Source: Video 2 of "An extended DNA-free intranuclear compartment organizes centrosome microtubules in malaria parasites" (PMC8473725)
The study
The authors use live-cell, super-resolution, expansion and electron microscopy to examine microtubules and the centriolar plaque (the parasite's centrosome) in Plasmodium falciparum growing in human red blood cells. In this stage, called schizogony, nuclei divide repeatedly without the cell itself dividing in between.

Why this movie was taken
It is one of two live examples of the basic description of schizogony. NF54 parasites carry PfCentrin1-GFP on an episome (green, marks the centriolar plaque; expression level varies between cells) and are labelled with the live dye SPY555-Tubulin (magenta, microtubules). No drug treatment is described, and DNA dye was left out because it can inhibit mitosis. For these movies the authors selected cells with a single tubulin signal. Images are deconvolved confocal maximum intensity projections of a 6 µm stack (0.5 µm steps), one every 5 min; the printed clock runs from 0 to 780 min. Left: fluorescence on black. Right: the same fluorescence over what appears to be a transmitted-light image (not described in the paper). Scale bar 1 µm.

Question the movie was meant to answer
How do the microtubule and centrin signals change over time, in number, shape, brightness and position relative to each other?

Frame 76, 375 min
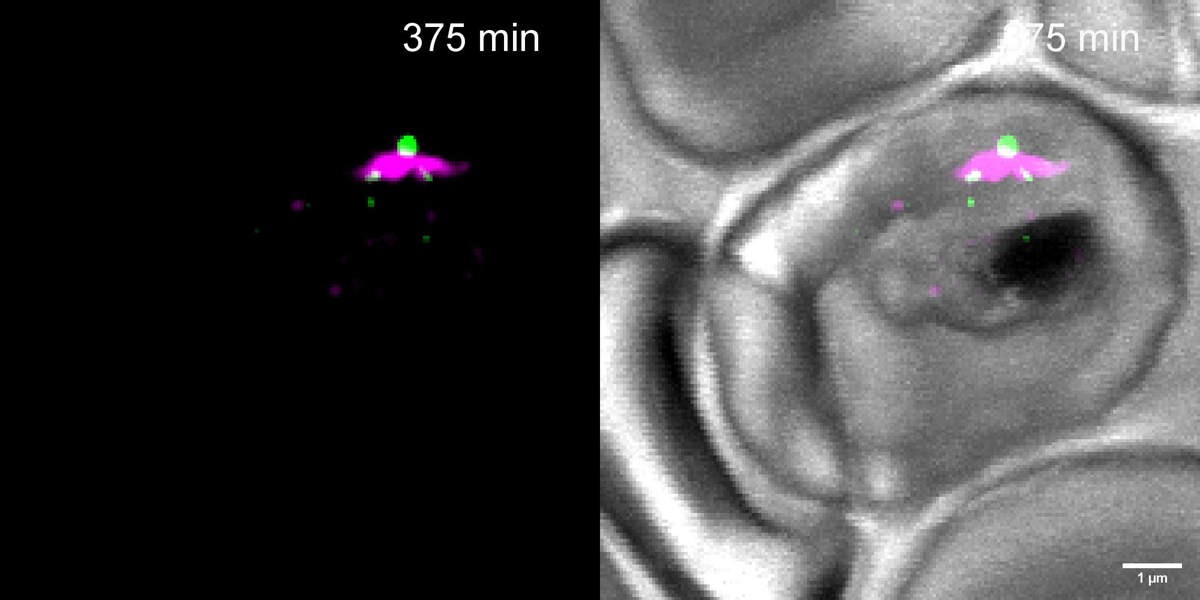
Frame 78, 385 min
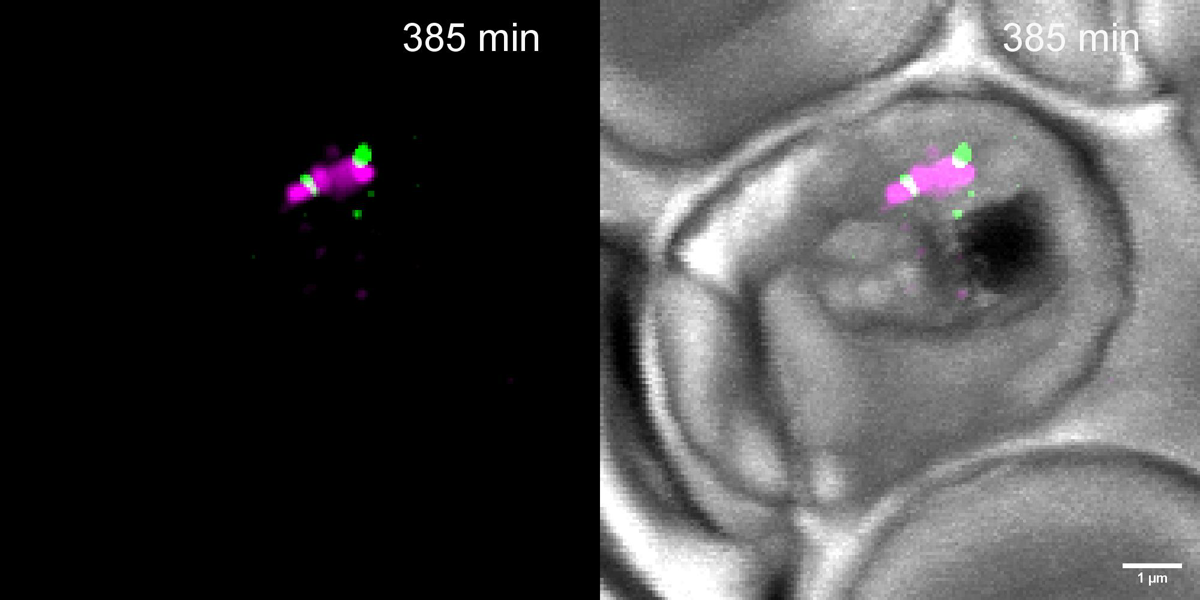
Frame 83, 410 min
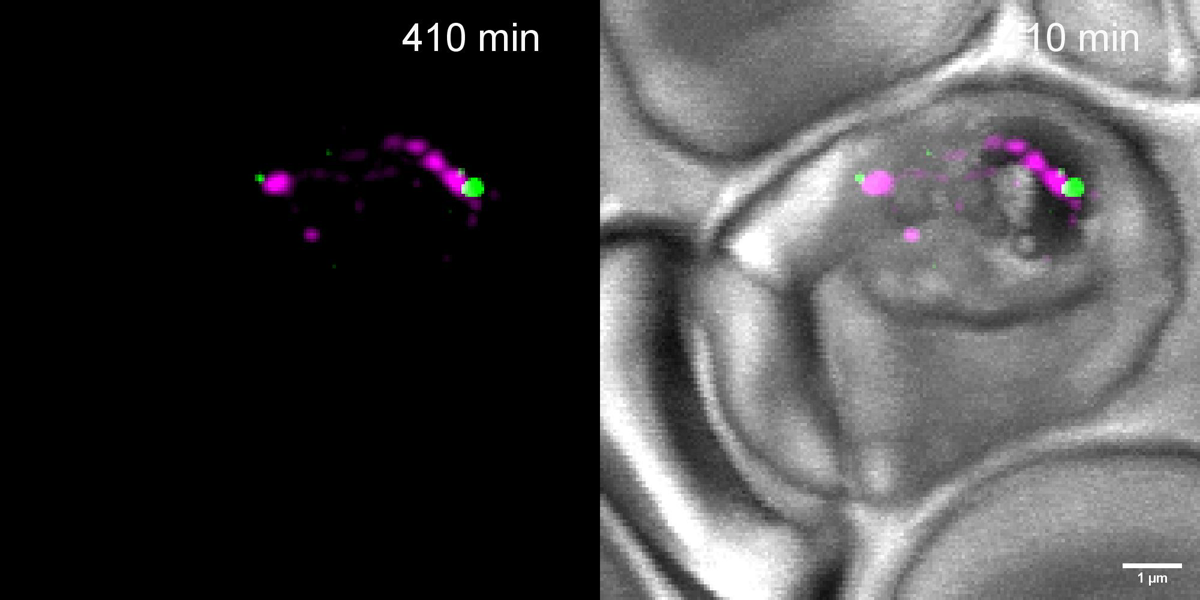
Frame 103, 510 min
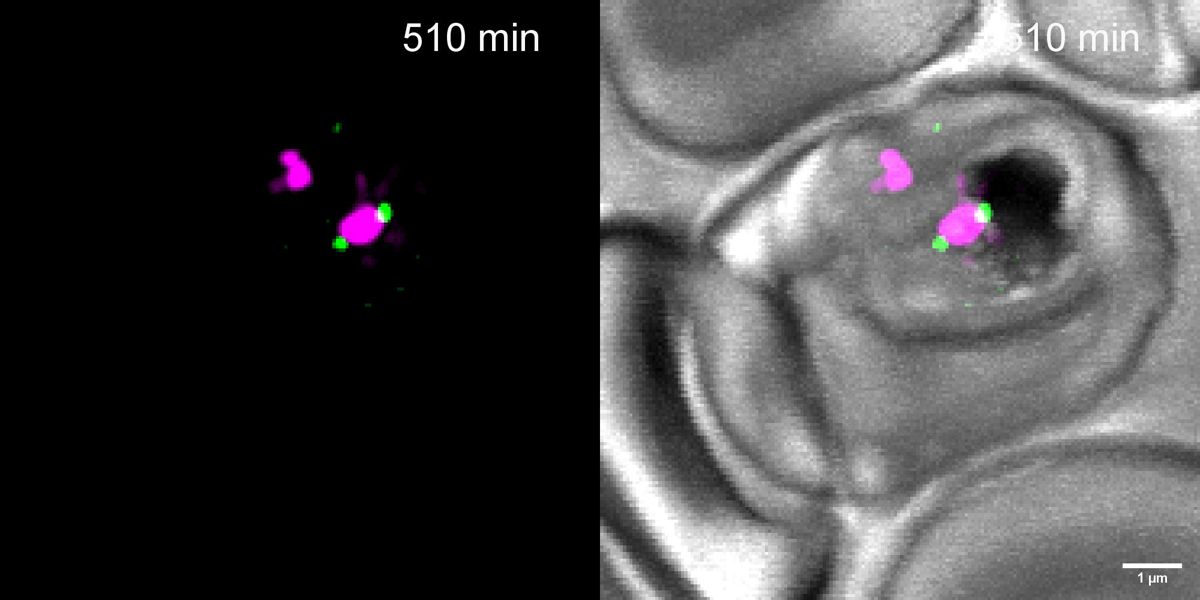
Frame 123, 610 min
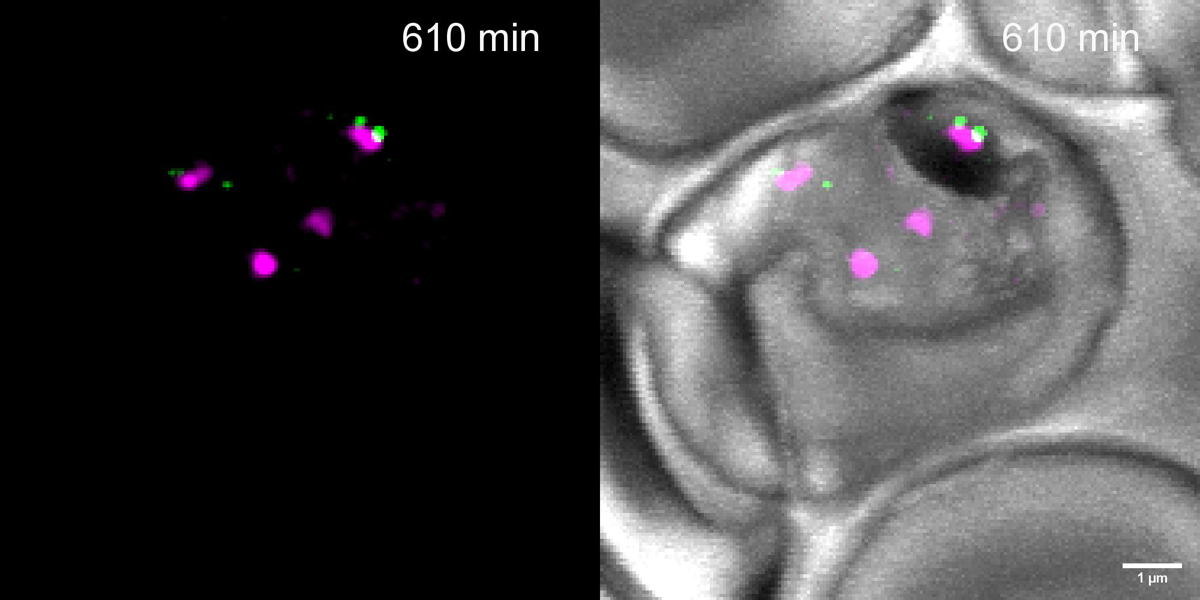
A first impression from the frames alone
Centrin is shared very unequally between sister plaques, and the inequality recurs in the next mitosis. Seen: from 400 to 420 min the haemozoin-side pole has a large centrin focus and the other pole a small or missing one. At 465-530 min the haemozoin-side spindle again pairs one large and one small focus, and the other spindle often shows none. Inference: an older plaque may keep its centrin while the new one loads slowly, an age asymmetry in a centrosome without centrioles. The bias fluctuates before anaphase (the other pole is as bright at 355 min), and episomal expression, depth or saturation could mimic it.

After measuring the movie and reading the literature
Sister spindle poles show unequal centrin for hours
In the one parasite that could be followed, one pole of the first dividing spindle showed several times more tagged centrin than its partner and a bright-dim pair was seen again on that side in the next division, but not in the third, and the movie cannot show whether the brighter pole is the older one.

What the movie cannot test comes first: plaque age is unmarked, intensities are clipped and projected, and only one live cell is available. The malaria parasite's centrosome, the centriolar plaque, has no centrioles. The first reader saw one plaque hold more centrin than its sister through two mitoses and suggested an age difference. The inequality is there; the age explanation does not follow.

In the first anaphase (frames 81-91) the haemozoin-side plaque is brighter in 11 of 11 frames, median ratio 6.8, with a ratio of sums from 5 to 14 depending on threshold. In the next mitosis that side's spindle has a brighter upper pole in 18 of 20 scorable frames; among paired foci the median is 2.65-fold while tubulin is equal between the halves, which argues against depth. After division two the probable sister pairs are again unequal, 210 v 50 and 98 v 0, though the pairing is inferred.

Several results go against a fixed identity. In the first metaphase the bias is 8 of 11 pairs and not above chance in a block test. The second-mitosis bias reaches p 0.002 with 2-frame blocks but 0.063 with 4-frame blocks. Reversals occur at frames 64, 72, 74, 108 and 110. The third division of the brightest nucleus is even, 9 of 20 frames, and frame noise alone gives a 1.65-fold difference there. A fixed endogenous-centrin spindle is 1.17-fold.

The source paper plots when foci appear, not how much sisters hold. In Fig 1C the poles look similar until 170 min and the haemozoin-side focus is brighter at 185 min, so there the difference arises after separation.

Ordinary routes exist in print. Centrins condense in a concentration-dependent way and overexpressed Cen1-GFP changes focus formation. Plaques duplicate their centrin-bearing outer part ahead of mitosis and at different times. Sister nuclei compete for a limiting pool in DNA replication; competition for centrin is untested. Adaptive deconvolution can exaggerate contrast.

I conclude that unequal displayed centrin, lasting about 2.5 h, is real in this one cell, most likely from chance loading of an episomal pool that later evens out. Total green does not fall steadily, so this is not simple bleaching. Retention by an older plaque stays possible, at about 15%. The deciding test is unclipped 3D intensity in many lineages with a pulse-labelled plaque protein, ideally without overexpression.

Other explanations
1. Age asymmetry, old plaque keeps its centrin (about 15%). For: the haemozoin side leads in the first anaphase and has a bright-dim pair next; both inferred sister pairs are unequal after division two; the paper finds the second focus about 65 min after the first. Against: no age marker; first-metaphase bias is not above chance; reversals; parity in the third division; spindle rotates between 5 min frames (end-on at frame 66), so pole identity is not secure; V4.1 near equal.

2. Depth, focus, deconvolution, display (about 20% as main cause; very probably a contributor). For: projections with 0.5 um steps, adaptive Lightning plus Huygens, clipping, dropouts such as frame 106, threshold-dependent ratio, 1.8x tubulin between anaphase halves, a 0.63 correlation of tubulin-half and centrin ratios in first metaphase. Against: in the second mitosis tubulin halves are equal (0.97) and uncorrelated with centrin ratio (-0.22); inequality persists at wide projected separation.

3. Cell-cycle lead, outer plaque already doubled (about 10%, may combine with the main one). For: doublet-like foci at 87, 91, 95; 8% of plaques at 2-5 nuclei are mitotic and double-branched (PMC10727503). Against: predicts about twofold; does not by itself explain unequal poles in the next metaphase.

4. Pigment glow or bleed-through: unlikely; the signal is a compact spot at the spindle pole.

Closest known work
Nearest: PMC10727503 (opened, passages). Endogenous centrin by expansion microscopy; plaques carry one or two outer branches/centrin foci and duplicate these before the next mitosis. Same: plaques differ in outer content within a cell. Differs: fixed, counts branches. Left as new: a live time course of sister-pole brightness, in one cell.
PMC10775985 (opened, passages): Plasmodium centrins condense; Cen1-GFP overexpression makes extra and early foci; no sister comparison in the passages read.
PMC10180636 (opened, passages): centrin intensity per plaque on Slp knockdown, not sister inequality.
PMC13408688 (opened, passages): sister nuclei compete for a shared pool in DNA replication; pure inheritance models rejected. Not centrin.
PMC10470535 (opened, passages): microtubules and S phase; no pole asymmetry in the passages.
PMC4564689 (opened, passages): yeast half-bridge has more centrin on the newly assembled Sfi1; within one half-bridge, not between spindle poles.
PMC7470843, PMC4579388, PMC11252449 (abstracts only): old/new pole asymmetry in yeast and human cells.

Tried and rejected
Threshold 20-254: inequality survives, its size does not. Tubulin depth control: 1.8-fold in anaphase, 0.97 in the second mitosis. Projected tilt: unequal pairs persist at wide separation. Block sign-flip test: supports the second mitosis only at 2-frame blocks, not the first metaphase. Symmetry control: the same measurement gives parity in the third division. Bleaching: no steady fall of total green. An earlier idea that the bright focus and its partner share a conserved pool was dropped: values are clipped. Age labelling could not be done: the first focus is intermittent before frame 62.

